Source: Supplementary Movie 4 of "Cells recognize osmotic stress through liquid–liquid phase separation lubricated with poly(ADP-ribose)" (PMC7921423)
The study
The authors ask how mammalian cells sense osmotic stress. They study ASK3, a kinase known from their earlier work to be activated under hypoosmotic and inactivated under hyperosmotic stress, using live imaging, biochemistry and simulations in human HEK293A cells.

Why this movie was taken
Protein phosphatase 6 (PP6) was already known to dephosphorylate ASK3; ANKRD52 is one of the PP6 subunits. The two proteins were filmed together in a live HEK293A cell expressing ASK3-tdTomato (magenta) and ANKRD52-Venus (green); overlap of the two colours looks pale or white. Single panel, two-channel confocal imaging at 37 °C, about 5 s between frames. The cell is in isoosmotic medium (about 300 mOsm) for the first 5 min, then hyperosmotic medium is added (500 mOsm; mannitol-supplemented in the paper's standard method). A 'Hyperosmotic stress' label appears in the frames. The printed clock (min, sec) runs from 0 to about 35.5 min. Scale bar 20 µm.

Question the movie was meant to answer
How are ASK3 and ANKRD52 distributed in the cell before and after hyperosmotic stress, and how do their distributions relate to each other over time?

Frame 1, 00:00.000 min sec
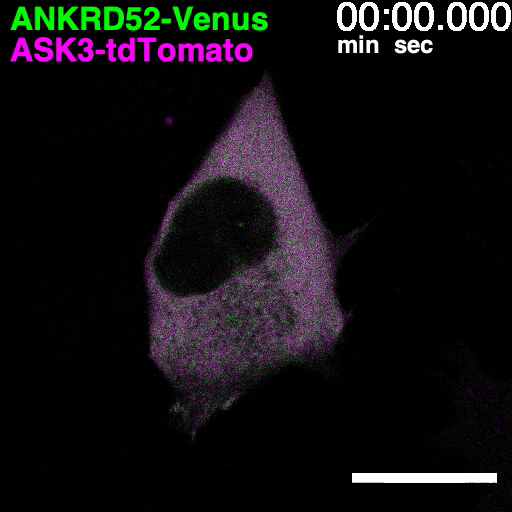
This HEK293A cell carries both halves of a kinase-phosphatase pair that helps it respond to osmotic change. ASK3 is a MAP kinase kinase kinase whose activity falls under hyperosmotic stress and rises under hypoosmotic stress. PP6 dephosphorylates it, and ANKRD52 is the ankyrin-repeat subunit of PP6, probably helping to choose or position substrates. When the medium reaches about 500 mOsm, water should leave within seconds to minutes, concentrating and crowding the cytosol. The experiment asks where the two proteins go then, and whether they go together.

For now the cell is at rest in isoosmotic medium, spread and attached, with thin processes reaching from its edge. ASK3-tdTomato and ANKRD52-Venus are both dispersed through the cytoplasm, with no obvious condensates or membrane enrichment. Both are largely kept out of the large nucleus, as expected for big proteins without net nuclear import. The mottled, dimmer zone beside the nucleus is probably where organelles displace cytosol; the fine pixel-to-pixel speckle is mostly detector noise, not separate clusters of each protein.

The two proteins therefore share a compartment, but at this resolution that does not show that they are bound. The image reports location, not ASK3 phosphorylation, and both proteins are tagged and expressed from introduced constructs.

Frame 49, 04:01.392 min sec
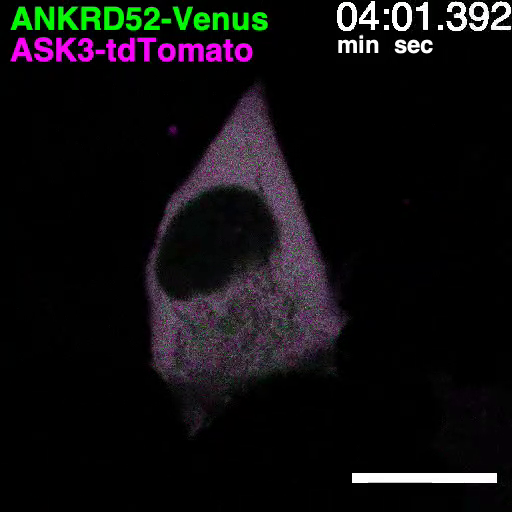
The cell stays at its isoosmotic resting state, and both proteins remain dispersed. Over four minutes neither ASK3-tdTomato nor ANKRD52-Venus gathers into lasting puncta, moves to the membrane or enters the nucleus, and the two keep the same shared cytoplasmic pattern. At this level of expression, then, neither the tags, the added protein nor repeated laser exposure is enough to make them visibly cluster. That makes this a useful baseline for the coming stress, although assemblies below the resolution limit could still exist.

The cell is not inert: the mottled region beside the nucleus keeps rearranging, probably as organelles move through the optical section. The thin process on one flank fades gradually, through either retraction or a slight focus shift. The cell keeps its broad outline, with no clear sign of the shrinkage that water loss would cause; its small displacement is mostly drift, since the spot outside it moves similarly.

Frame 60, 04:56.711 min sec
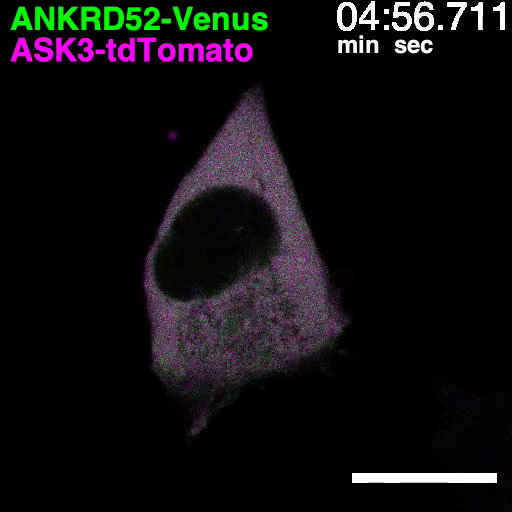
The cell reaches the end of its isoosmotic period without visibly responding. ASK3-tdTomato and ANKRD52-Venus stay dispersed in the cytoplasm and out of the nucleus, and the cell and nucleus show no clear shrinkage. Any condensation seen after the medium change can therefore be judged against a diffuse starting state.

One refinement to my earlier "same shared pattern": a small juxtanuclear patch within the organelle-rich zone stays relatively richer in Venus than in tdTomato. It is diffuse and persists across the interval, so it is unlikely to be noise alone. ASK3 may be more strongly excluded there, or organelle autofluorescence may add to the Venus channel; it does not look like a discrete ANKRD52 condensate. Dim gaps around it keep shifting, probably from organelle traffic. The faint streak inside the nucleus could be a fold in its envelope holding a little cytoplasm.

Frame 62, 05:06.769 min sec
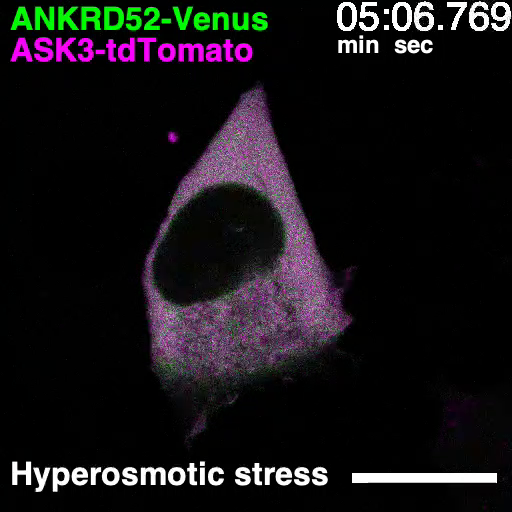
The cell has just met the hyperosmotic medium, and its first seconds bring no condensation that can be resolved. ASK3-tdTomato and ANKRD52-Venus remain dispersed through the cytoplasm and out of the nucleus. Water has probably begun to leave wherever the added solute has arrived, but mixing and efflux may still be incomplete.

The cytoplasmic signal rises, especially for ASK3-tdTomato. Water loss could concentrate both proteins this way, but the spot outside the cell also brightens, the flank process reappears, and the nuclear profile grows slightly when osmotic shrinkage should reduce it. A focal shift caused by adding medium therefore probably explains much of the change, and concentration cannot yet be separated from it. The cell outline has not clearly contracted.

The juxtanuclear Venus-rich patch is now less distinct, which fits a structure passing out of the optical section better than a lasting ANKRD52 assembly. If clustering follows, it begins after this point, from a still-diffuse pool.

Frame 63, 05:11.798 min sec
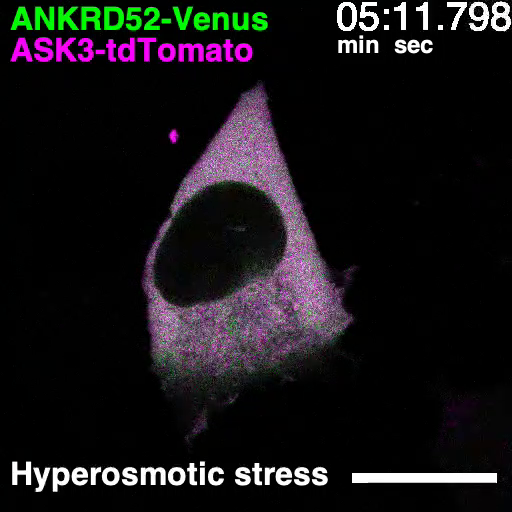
The cell may be starting to lose water, but its shape barely reports it yet. Along the thin flank beside the nucleus, the previously smooth edge shows a shallow notch, under half a micrometre deep, where the membrane lies close to the nuclear envelope. The rest of the outline, including the opposite edge, has not drawn in, and the area of the cell in this section is unchanged to within about 1%. As cytosol loses volume, the membrane could sink first where there is little cytoplasm beneath it, but a shift of the optical plane could also reshape this edge: the nuclear profile is still enlarging and the spot outside the cell brightens strongly.

ASK3-tdTomato and ANKRD52-Venus are now each about 50% brighter in the cytoplasm than 15 seconds earlier, as concentration would predict, with focus contributing an unknown share. Neither protein forms resolvable condensates. Their speckle remains noise-like, and both stay out of the nucleus. If crowding is already building, it is doing so ahead of visible clustering, though crowding itself is not measured here.

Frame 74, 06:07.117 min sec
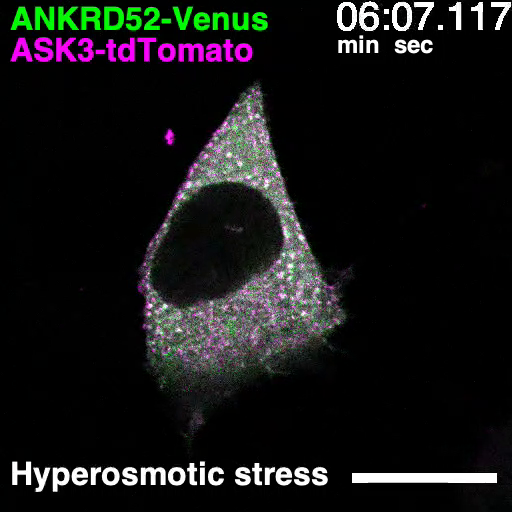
ASK3 now condenses out of the cytosol. Within about 10 to 20 seconds of the last note, the smooth pool turns grainy, first most clearly beside the nucleus toward the flank process. Discrete puncta stand out there by about 05:32, then appear through much of the cytoplasm and keep sharpening to 06:07. This is too fast for new synthesis and fits existing ASK3 crossing a concentration or crowding threshold as water leaves. The area of the cell in this section has so far fallen only about 2%, and the nucleus changes little. Phase separation is likely, though the puncta have not yet been seen to fuse, and recruitment to vesicles is not excluded.

Many interior puncta are pale and bright, so ANKRD52 is present and probably enriched with ASK3. Puncta along the cell edge are richer in tdTomato. Since 05:11 the cytosol between puncta has lost over a fifth of its tdTomato signal while Venus has not fallen. ASK3 therefore seems to leave the dilute pool more completely, while much ANKRD52 stays dispersed. Shared puncta could bring PP6 to ASK3, but dephosphorylation is not visible here.

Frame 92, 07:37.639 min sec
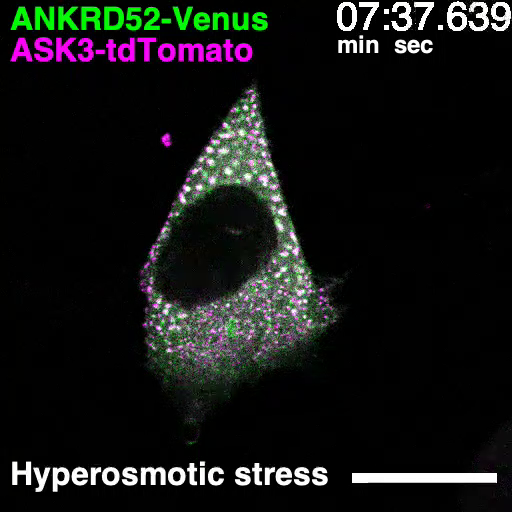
The condensates now grow by draining ASK3 from the cytosol rather than by becoming fewer: over about 90 seconds their number stays roughly constant, while those toward the tapered tip brighten and typically widen from about 0.7 to 0.8 µm, the largest reaching about 1 µm. Cytosolic tdTomato between them falls by more than a fifth. Existing condensates are therefore probably drawing in more dispersed ASK3, with new small ones still becoming visible. Neighbours touch in places, but no single fusion can be followed clearly, so liquid behaviour remains an inference.

ANKRD52-Venus accumulates in the same bodies, as their pale centres show, but the surrounding cytosol stays relatively Venus-rich. ANKRD52 thus partitions into them less completely than ASK3, and the small peripheral puncta remain tdTomato-rich. In the organelle-rich zone condensates stay finer, near the resolution limit, perhaps because organelles restrict their movement and merging.

The cell and now the nucleus each lose about 7–8% of their area in this section, consistent with continued water loss, though focus may contribute. The juxtanuclear Venus-rich patch is distinct again; it does not enlarge with the condensates and looks like a separate structure.

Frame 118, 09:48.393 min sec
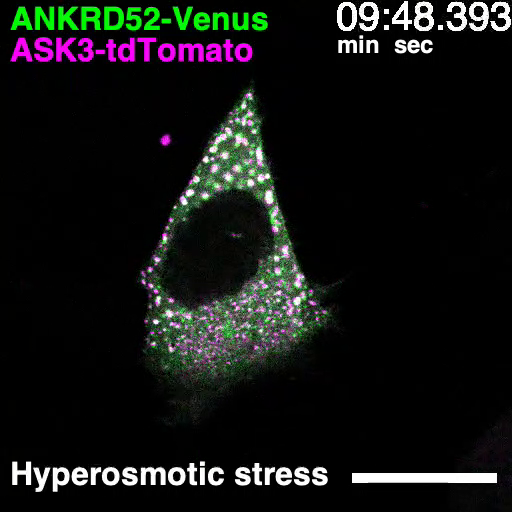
ASK3 condensates now coarsen as well as grow. Over about two minutes the tapered end loses roughly a fifth of its bodies, while the typical one there widens from about 0.8 to 0.9 µm. Coalescence contributes: near one edge of the tapered end, a short curved chain of bodies draws together into one compact body within about 15 seconds (08:38–08:53), and along the thin cytoplasm flanking the nucleus several small bodies become one elongated body by about 09:10. The optical section could still hide part of each event, and ripening may contribute. In the organelle-rich zone the puncta become slightly fewer but hardly larger, so merging there is probably hindered.

ANKRD52 is still enriched in many large bodies, yet its relation to ASK3 is becoming less uniform. As ASK3 drains from the cytosol, small Venus-rich patches stand out between and beside condensates. Some ANKRD52 may be forming separate or adjoining assemblies, though movement between channel exposures could mimic small offsets.

The nuclear profile shrinks by about a tenth, the cell's section by slightly less, and the thin basal process disappears. This fits continued volume loss or retraction, but a focus change could also explain it.

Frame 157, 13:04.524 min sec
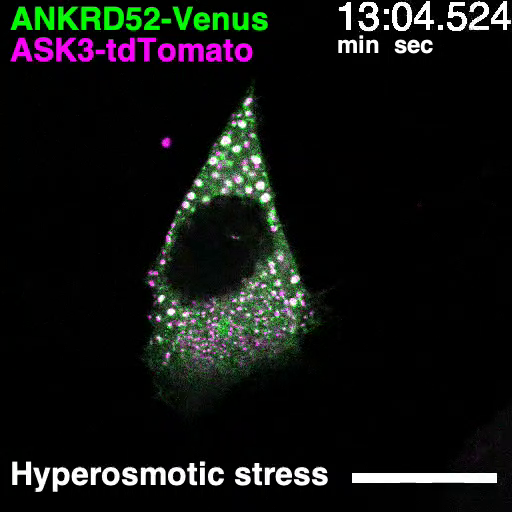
ASK3 condensates keep coarsening, but over minutes now rather than seconds, and one coalescence can be followed through. A row of bodies along one edge of the tapered end is in contact by about 10:08, becomes one rod-like body by about 10:40, and relaxes to a nearly round body by 13:00. In the same region a touching pair separates again, so contact does not always lead to fusion. Slow rounding of a merged body fits a liquid-like, rather viscous condensate lowering its surface area. No new wave of puncta appears, and the tapered end trades many small bodies for fewer, rounder ones.

ANKRD52 reaches its strongest enrichment so far: Venus in the larger bodies is now about 1.9 times that of the surrounding cytosol, with only a small share of their pixels saturated. Many small puncta at the edge and in the organelle-rich zone remain tdTomato-rich. Small Venus-rich patches persist between and against condensates, so separate or adjoining ANKRD52 pools now look less like chance offsets. The juxtanuclear Venus-rich patch also persists, without coarsening like them.

The cell's section falls by a further 8% and the nuclear profile by about 12%, through slow volume loss or focus drift. The condensates show no sign of dissolving while the stress continues.

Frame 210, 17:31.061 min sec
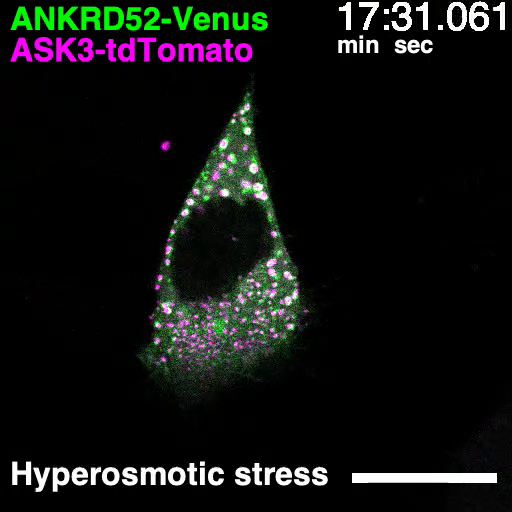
ASK3 coarsening is now slow and uneven. In the organelle-rich zone a few bodies between the nucleus and the neighbouring flank grow to about 1 µm, but the typical punctum there stays near 0.6 µm and the number falls only slightly, so growth remains slowed rather than blocked. At the tapered end ASK3 bodies become sparser, but they enlarge little further and some dim, so coalescence or loss from the section could both explain the falling number.

ANKRD52's relationship with ASK3 becomes more structured. Many bodies still hold both proteins, but Venus-rich patches repeatedly abut ASK3 bodies on different sides, staying on the same side for several frames, and a few larger bodies look tdTomato-tinged at the centre with a paler rim. Varied directions argue against a simple channel misalignment, and persistence makes movement between exposures a poor explanation. Partly immiscible or adjoining phases are plausible, so uniform mixing no longer describes the pair well. Enrichment of Venus in the large bodies has begun to slip from its earlier peak.

The cell's section falls by about 6% and the nuclear profile similarly, perhaps from slow volume loss or focus drift. The condensates persist after twelve minutes of stress.

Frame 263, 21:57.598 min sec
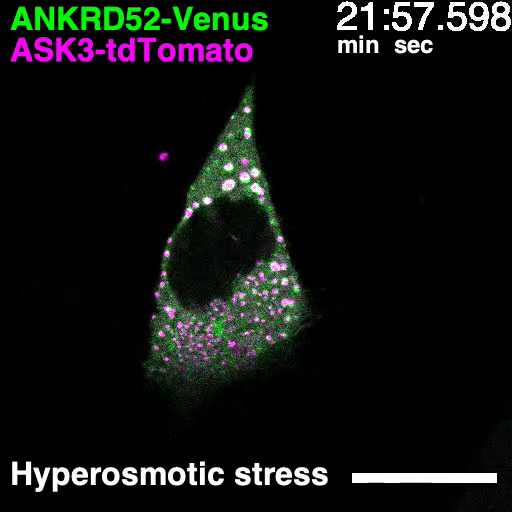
ASK3 condensates now fuse like liquid droplets. Beside the nucleus, next to the organelle-rich zone, two neighbouring bodies touch at about 18:01, form one bean-shaped body, and relax to a nearly round one within about 80 seconds. At the base of the tapered end, two bodies still apart at 20:42 are in contact at 20:47 and look like a single body at 20:52, which then stays slightly oval. Ripening probably contributes as well. The tapered end loses many small bodies while a few near the nucleus grow to 1.5 µm or more, so the slowdown I noted there was temporary. The organelle-rich zone thins a little, but its bodies stay smaller.

ANKRD52 remains in the large condensates, but less evenly: Venus is now brighter in a rim than at the centre of many, and crescents sit on some edges. Its separate small patches become scarcer and the intervening cytosol smoother. They may have joined the condensates or dissolved; focus could also contribute. Partial demixing within shared condensates is therefore plausible. The juxtanuclear Venus-rich patch persists, and the cell's section stops shrinking.

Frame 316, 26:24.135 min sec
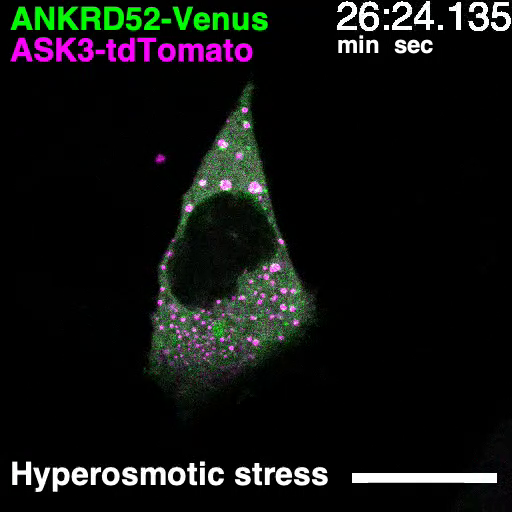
ASK3 condensates keep merging near the nucleus. At the base of the tapered end, three large bodies gather into a contacting cluster at about 24:23. A lobed pair remains visible until about 26:04, and by 26:24 a single rounder body occupies that place. Fusion here takes about two minutes, which suggests viscous material. Coarsening no longer accounts for all the change, however: the total area of ASK3 condensates falls by about a fifth, while tdTomato in the cytosol rises slightly. Some ASK3 is therefore probably redissolving, although loss from the section may contribute.

The main change is in ANKRD52. The large condensates shift from nearly white to tdTomato-tinged: their Venus signal falls by about 16% while that of the surrounding cytosol rises by about 7%. Bleaching would dim both pools, so ANKRD52 is probably returning to the dilute pool while much ASK3 stays condensed. Their centres lose Venus more than their rims do, so what remains is increasingly peripheral. Larger size therefore does not ensure stronger ANKRD52 enrichment, as I suggested earlier.

The nucleus and tapered end no longer shrink, and look slightly broader, perhaps from modest volume recovery or focus.

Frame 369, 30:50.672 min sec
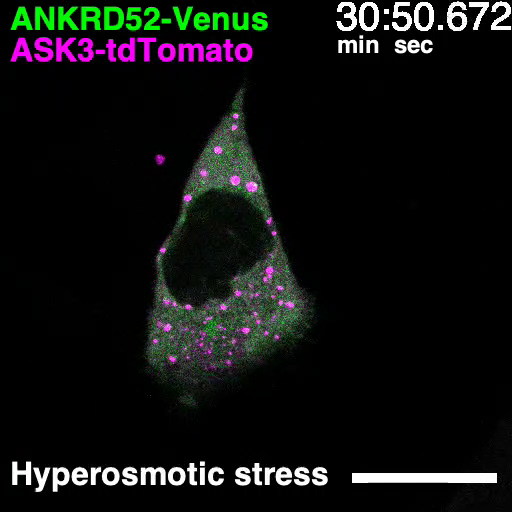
ANKRD52 and ASK3 continue to part company. The large ASK3 condensates beside the nucleus lose most of their remaining pale patches over several minutes and become almost evenly tdTomato-rich, while the surrounding cytosol keeps a clear Venus signal. Venus in the condensates falls by about a quarter, against about a tenth in the cytosol, and none of it is now saturated, so uniform bleaching or display clipping cannot explain the difference. ANKRD52 partitioning is really falling, to little above the cytosol. The early shared condensates were therefore not a fixed mixture: ASK3 stays condensed without strong ANKRD52 enrichment. Whether ASK3 phosphorylation changes with this cannot be seen.

The ASK3 condensates themselves dwindle. Fine puncta thin out in the organelle-rich zone and along one flank, the overall number falls by about a quarter and the total condensed area by nearly a fifth, while the biggest bodies barely grow. Ripening or coalescence alone would conserve the condensed material, so some ASK3 is probably dissolving, unless it is leaving the optical section. Two large bodies at the base of the tapered end draw close without merging. The tapered tip bends and narrows slightly, but the nucleus shows no renewed shrinkage.

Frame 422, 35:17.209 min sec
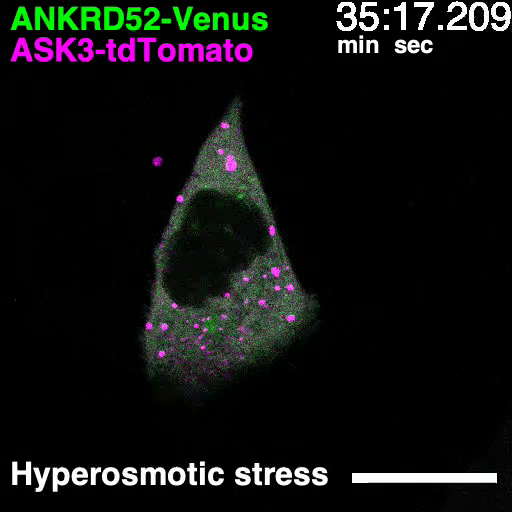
ASK3 condensates give a clearly followed late coalescence. The two large bodies at the base of the tapered end, which I noted had drawn close without merging, stay separate until about 32:46, touch at 32:51 and form one larger body by 33:01 that then moves as a unit. It remains mostly elongated two minutes later; a briefly round outline near 35:00 comes with a smaller area, so its long axis probably turned out of the section. It may be viscous or partly gelled, or newly taking in a small neighbour. On the flank beside the nucleus, two smaller bodies touch at about 34:30 and become one elongated body within about 20 seconds, confined between membrane and nuclear envelope. Meanwhile total condensed area falls by nearly another fifth and puncta in the organelle-rich zone thin out, through merging, dissolution or loss from focus.

ANKRD52 does not visibly re-enrich: Venus in the condensates exceeds the cytosol so slightly that tdTomato bleed-through could account for it. Small Venus-rich specks gather beside the nuclear envelope for a few minutes, then weaken; they could be ANKRD52 assemblies or autofluorescent organelles. After thirty minutes of stress, some ASK3 remains condensed while ANKRD52 is mostly dispersed. The cell's notched flank smooths, perhaps through modest volume recovery or a focus change.

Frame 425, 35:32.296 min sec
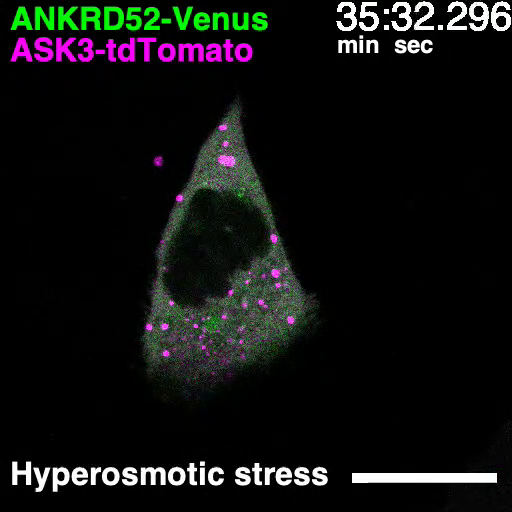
The ASK3 condensates stay mobile but do not coarsen measurably over these 15 seconds. The large body at the base of the tapered end turns from lengthwise to crosswise without rounding up. A small neighbour touches or overlaps it at 35:27 and is separate again by 35:32, so contact alone does not ensure fusion. Together these suggest a viscous or partly gelled body, or two lobes adhering more than mixing, so my "one larger body" may overstate how completely it had fused. The elongated body on the nuclear flank slides about 1 µm along the narrow cytoplasm, away from the tapered end. Another near the opposite end of that flank vanishes without its neighbours growing, so it probably left the optical section.

ANKRD52-Venus remains mostly dispersed, with the juxtanuclear patch unchanged. The movie thus ends with ASK3 only partly condensed, its bodies holding about a fifth of the tdTomato signal in this section, after its early, partial co-enrichment with ANKRD52 has largely faded; location alone cannot show whether PP6 acted on ASK3.

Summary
Hyperosmotic medium draws water out of the cell and should crowd the cytosol, probably driving ASK3 past a threshold for condensation. Until about 5 min, ASK3 and ANKRD52 are dispersed in the cytoplasm and kept out of the nucleus. Graininess appears about 05:22 and ASK3 puncta fill much of the cytoplasm by 06:07, before the cell's section has shrunk measurably; it then falls by about 28% and levels off near 17 min. Condensates first grow by draining the cytosol, then become fewer and larger at the tapered end, where fusions are visible from about 08:40. Among organelles they stay near 0.6 µm for most of the movie. Merged bodies round up over one to two minutes or stay elongated, suggesting viscous material.

ANKRD52 co-enriches early but incompletely, peaking near 13 min at about 1.9 times the cytosol, then forms patches beside and rims around ASK3 bodies. Its enrichment slips from about 17 min and is nearly gone by the end. ASK3 condensates hold about 45% of the section's tdTomato at 13–17 min but only about a fifth by 35:32, while the cytosolic signal rises modestly from its minimum, so part of the ASK3 has probably redissolved.

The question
The movie answers this largely. Both proteins are diffuse in isoosmotic medium (00:00–04:56), and ASK3 condenses within about half a minute of stress. ANKRD52 shares many bodies with ASK3 but leaves more in the cytosol (07:37–09:48). It also forms patches against ASK3 bodies on varied sides (13:04–21:57), so the two overlap and adjoin rather than mix uniformly. Late condensates are mainly ASK3-rich (26:24–35:32).

The late separation is real in this cell: from 17:31 to 26:24, Venus falls by about a fifth in condensates while rising by about a tenth in the cytosol, which bleaching cannot do, and few or no Venus pixels are saturated. Later, both pools dim and bleaching may contribute. One cell expressing introduced constructs, without a mock medium change, shows neither binding nor dephosphorylation.

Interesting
ANKRD52 enrichment is transient while many ASK3 bodies persist. PP6 directly dephosphorylates ASK3, which is rapidly inactivated under hyperosmotic stress [PMC12446641], so PP6 might act mainly early, or dephosphorylated ASK3 might retain it less. Confidence is good for the departure, low for its meaning. Swap the fluorophores, measure partition ratios in more cells, and test phosphatase-dead PP6 alongside an ASK3 phosphorylation time course.

ASK3 bodies dwindle as the cytosol regains tdTomato signal. In the paper's Supplementary Movie 2, Venus-ASK3 alone does the same: condensates become scarcer while the dilute signal rises. Volume recovery might relieve crowding, but this cell's section widens by only about 4% after 17 min, so other causes, such as changes in ASK3 itself, remain open. Confidence is moderate for redissolution, low for the cause. Image z-stacks with a volume marker, block regulatory volume increase (for example the cotransporter NKCC1), and return cells to isoosmotic medium.

Condensates grow less in the organelle-rich zone, and contacts do not always fuse or round up. Organelles may restrict collisions, and condensates may stiffen with age; since a fusion at 10–13 min was also slow, stiffening is weakly supported. Confidence is good for the slower growth, low for the stiffening. Label organelles, disrupt microtubules, and compare FRAP recovery in early and late condensates.

